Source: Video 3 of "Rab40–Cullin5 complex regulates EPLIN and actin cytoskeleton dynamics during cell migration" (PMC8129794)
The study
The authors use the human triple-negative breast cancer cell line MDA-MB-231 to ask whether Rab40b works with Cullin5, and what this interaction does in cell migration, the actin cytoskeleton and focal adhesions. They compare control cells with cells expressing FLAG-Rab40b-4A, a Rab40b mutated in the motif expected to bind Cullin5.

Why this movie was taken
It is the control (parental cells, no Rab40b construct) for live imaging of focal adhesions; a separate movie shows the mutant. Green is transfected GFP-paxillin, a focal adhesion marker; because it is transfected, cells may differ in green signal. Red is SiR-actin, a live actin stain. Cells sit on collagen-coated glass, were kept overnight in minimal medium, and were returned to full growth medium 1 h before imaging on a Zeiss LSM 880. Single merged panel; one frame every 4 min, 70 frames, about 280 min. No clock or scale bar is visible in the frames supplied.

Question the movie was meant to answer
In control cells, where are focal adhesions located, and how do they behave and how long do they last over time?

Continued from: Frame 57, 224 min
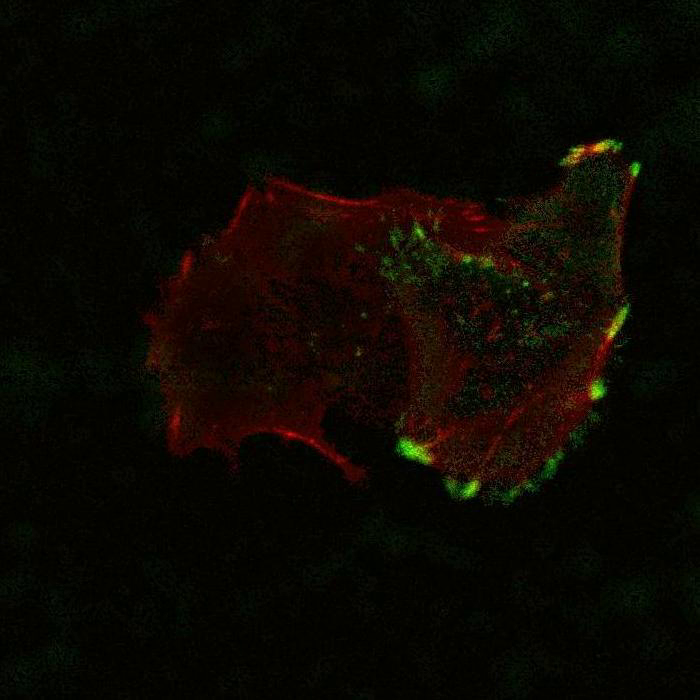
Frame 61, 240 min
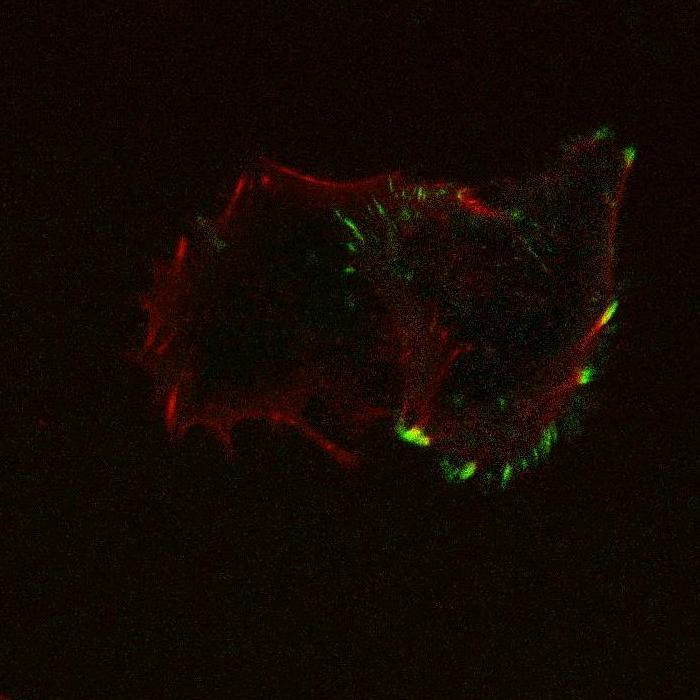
The paxillin-expressing cell carries its advance beneath the neighbour forward through another round of adhesion replacement. As focus sharpens at 228 min, the front's patches resolve into thin streaks. Beyond shared drift, longer streaks lie further forward by 232 min, while the curved line of adhesions behind them fades. The longest streak then roughly holds its place through 240 min as short adhesions collect beside it, consistent with the cell advancing over gripping sites rather than dragging them.

Behind this front, an actin cable linking the upper front region to the outer side is clear at 228–232 min and largely gone by 240 min, so tension is probably being redistributed. The lower-corner plaque, now over 85 min old, persists as its earlier cross-body fibre fades and new fibres run inward from it.

The far upper corner loses most of its adhesive edge at 236–240 min, so that part of the replacement was temporary. The adjacent anchor, which itself formed beside that edge about 40 min earlier, survives as its lasting product. The lobe's adhesions persist as radial streaks. Faint actin crosses the gap between the neighbour and lower corner, though its owner is unclear.

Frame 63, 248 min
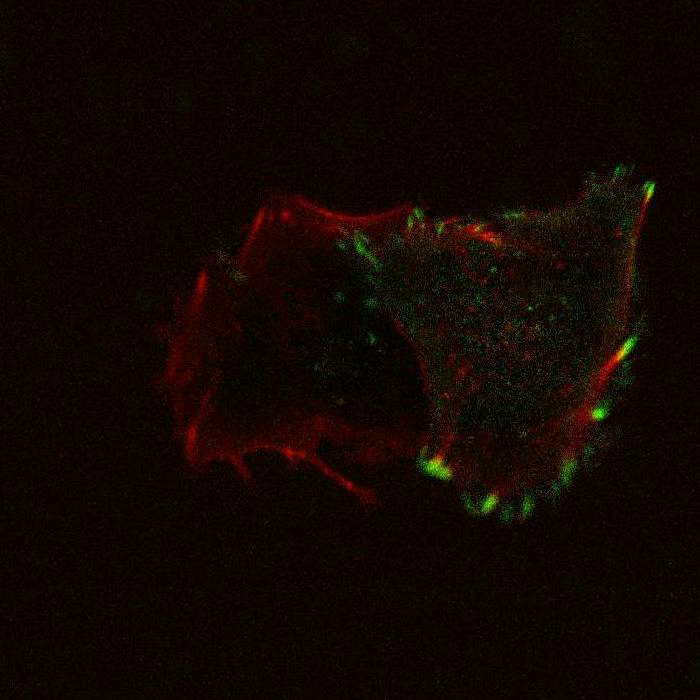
The paxillin-expressing cell pauses beneath its neighbour and prunes adhesions behind its front. Both cells shift together by drift; allowing for this, the longest front streak and the small adhesion behind it hold their places, while the shorter, inner streaks of the fan thin at 244 min and are lost by 248 min. Those at the upper margin partly survive. Faint patches deeper under the neighbour brighten little beyond what softer focus could explain, so I see no new advance.

Along the concave upper edge, the thin paxillin line set inward fades while a small patch appears at the margin. The nearby actin bundle breaks into short segments, consistent with adhesions being rebuilt at the edge as an older tension line dissolves.

The lower-corner plaque, now over 90 min old, outlasts the fading of the fibres running inward from it, though focus contributes to that fading. The outer-side, lobe and far-corner anchors also persist. Haze and spots across the body probably reflect a higher focal plane rather than central adhesion assembly.

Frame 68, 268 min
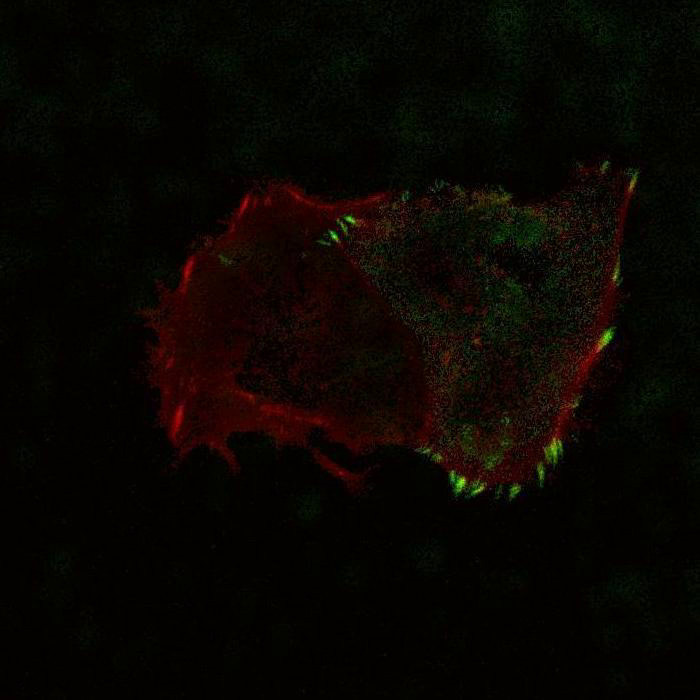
The paxillin-expressing cell stops gaining ground beneath its neighbour and releases two long-lived anchors. Allowing for shared drift, the front holds its position while its streaks resolve by 260 min into a short, parallel set that persists to 268 min. The hazy adhesions just behind them are lost by 264 min, and a straight margin then runs from this cluster to the lower corner, suggesting that the cell edge is tensed between these points.

The lower-corner plaque shrinks steadily to a trace at 268 min, after roughly 110–125 min. Its inward fibres stay strong until 252 min and weaken only once the plaque is already shrinking, so fading fibres accompany this loss rather than clearly causing it. The lower of the two large outer adhesions, which had been sliding inward, likewise shrinks by 264 min and is nearly gone by 268 min, about 120 min after it formed, so its earlier maturation did not make it permanent. The other survives on its actin bundle, with a small adhesion strengthening further up that edge.

The lobe's radial plaques persist. Along the upper edge, the cell dissolves its old bundle and bulges outward by 264–268 min with tiny paxillin spots, probably renewed lamellar probing.

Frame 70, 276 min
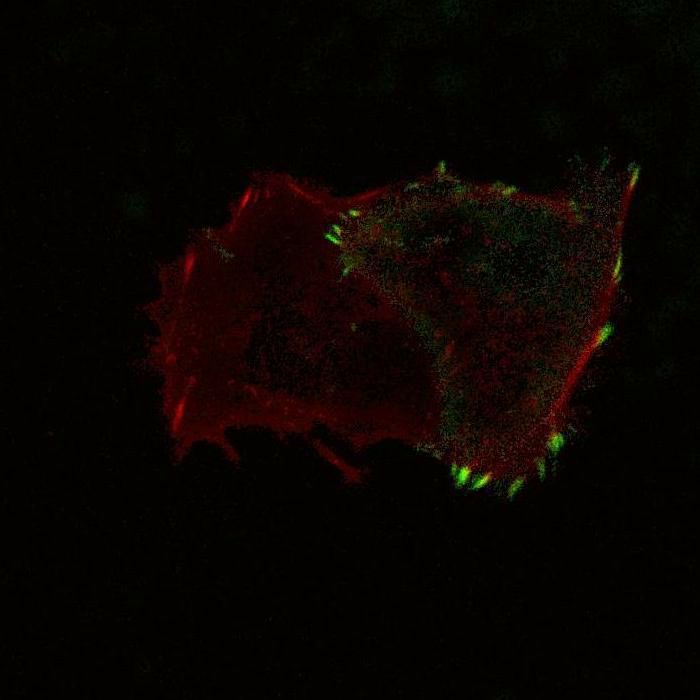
The paxillin-expressing cell turns its bulging upper edge into an anchored margin. The tiny paxillin spots there form a rim by 272 min, with a curved actin band just behind. By 276 min the rim resolves into separate adhesions, one pointing outward, and the actin band tightens along the edge, again suggesting adhesion before contractile reinforcement.

Beneath the neighbour, the cell keeps most of its front cluster and widens it: a paxillin patch appears just ahead of the straight margin at 272 min, and the edge has reached it by 276 min. The margin below becomes more concave, probably from tension, as the lower-corner trace fades. Other spots within the neighbour mostly vanish again, so they are not lasting adhesions.

The lobe and outer-bundle anchors persist, and the strengthening outer adhesion elongates. Over the movie, adhesions in this control cell are mainly peripheral: many last minutes to tens of minutes, and a few over 100 min.

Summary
The paxillin-expressing control cell holds the collagen mainly at its rim, where integrin adhesions connect to SiR-actin bundles that are probably contractile. At 0 min its largest anchors sit at corners joined by edge bundles. From 24 to 56 min it moves its outer margin outward and re-anchors the outer bundle on a new tip adhesion, while the original tip anchors dissolve. From 60 min it advances toward its neighbour, probably beneath it. Small adhesions form ahead while older ones behind dissolve. By 120 min it halts that front as a tensed corner and spreads a lower lobe that emerged from 100 min; the lobe's adhesive rim resolves into radial plaques by 164 min. From 164 min it reopens the advance higher up and carries it further by 232 min through repeated adhesion replacement, while large outer adhesions slide inward. It then pauses, releases its lower-corner plaque by 268–276 min and anchors a new upper bulge. The neighbour withdraws its lower tail around 124–152 min and extends actin spikes from its far side, but its adhesions are unreported.

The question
Partly answered. Adhesions are mainly peripheral, at corners, protruding margins and the ends of edge bundles (0, 56, 128, 276 min). Central ones are sparse; one pair lasted roughly 16–20 min (20–40 min). At the edge, many last minutes to tens of minutes, such as the row lost by 72 min and the arc lost by 192 min. Several exceed 90 min: the second tip anchor (28 to about 120–150 min), the lower outer adhesion (about 148–268 min), the lower-corner plaque (lost by 276 min), and an anchor on the far-corner outer edge from the start to about 200 min. Front adhesions mostly hold their place and are replaced, whereas some anchors on tensed edges slide inward (upper edge, 44–104 min; outer side, 152–276 min). In the companion mutant movie, one paxillin-reporting cell has bright inner adhesions on many central actin bundles, so sparse central adhesions may distinguish this control; that is one cell each. Focus and position drift, 4-min sampling misses fast events, and adhesions present at the first or last frame have incomplete lifetimes. The control alone cannot show what Rab40b–Cullin5 contributes.

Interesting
1. The cell advances into its neighbour's footprint, rebuilding adhesions as it goes (84, 224, 276 min). This could mean weak contact inhibition of locomotion, with the cell crawling underneath. The overlap is fairly certain; the vertical order is probable, since these adhesions should need the collagen. Z-stacks with differently labelled membranes, and many filmed collisions, would test it.

2. Anchor loss does not follow one order. The original outer-tip anchor (40–48 min) and uppermost corner plaque (188–192 min) dissolve after their actin fades, but the inner tip anchor (16–28 min) and lower-corner plaque (248–268 min) shrink while fibres are still strong. Lost tension may therefore be one route among several. In U2OS cells, low tension shortened adhesion lifetime, but α-actinin or active Dia1 restored stability [PMC3726642]. Confidence is moderate in the orders, low in causes. Traction microscopy or a vinculin tension sensor, with acute myosin II inhibition, would test this.

3. Paxillin often marks a new margin before an actin bundle forms there (28–40, 136–152 and 264–276 min), and reinforcement does not guarantee survival. Adhesions may seed bundles that later succeed or fail. Confidence in the order is moderate, in causation low. Faster TIRF imaging, and locally inhibiting adhesion or formin activity, could separate these steps.

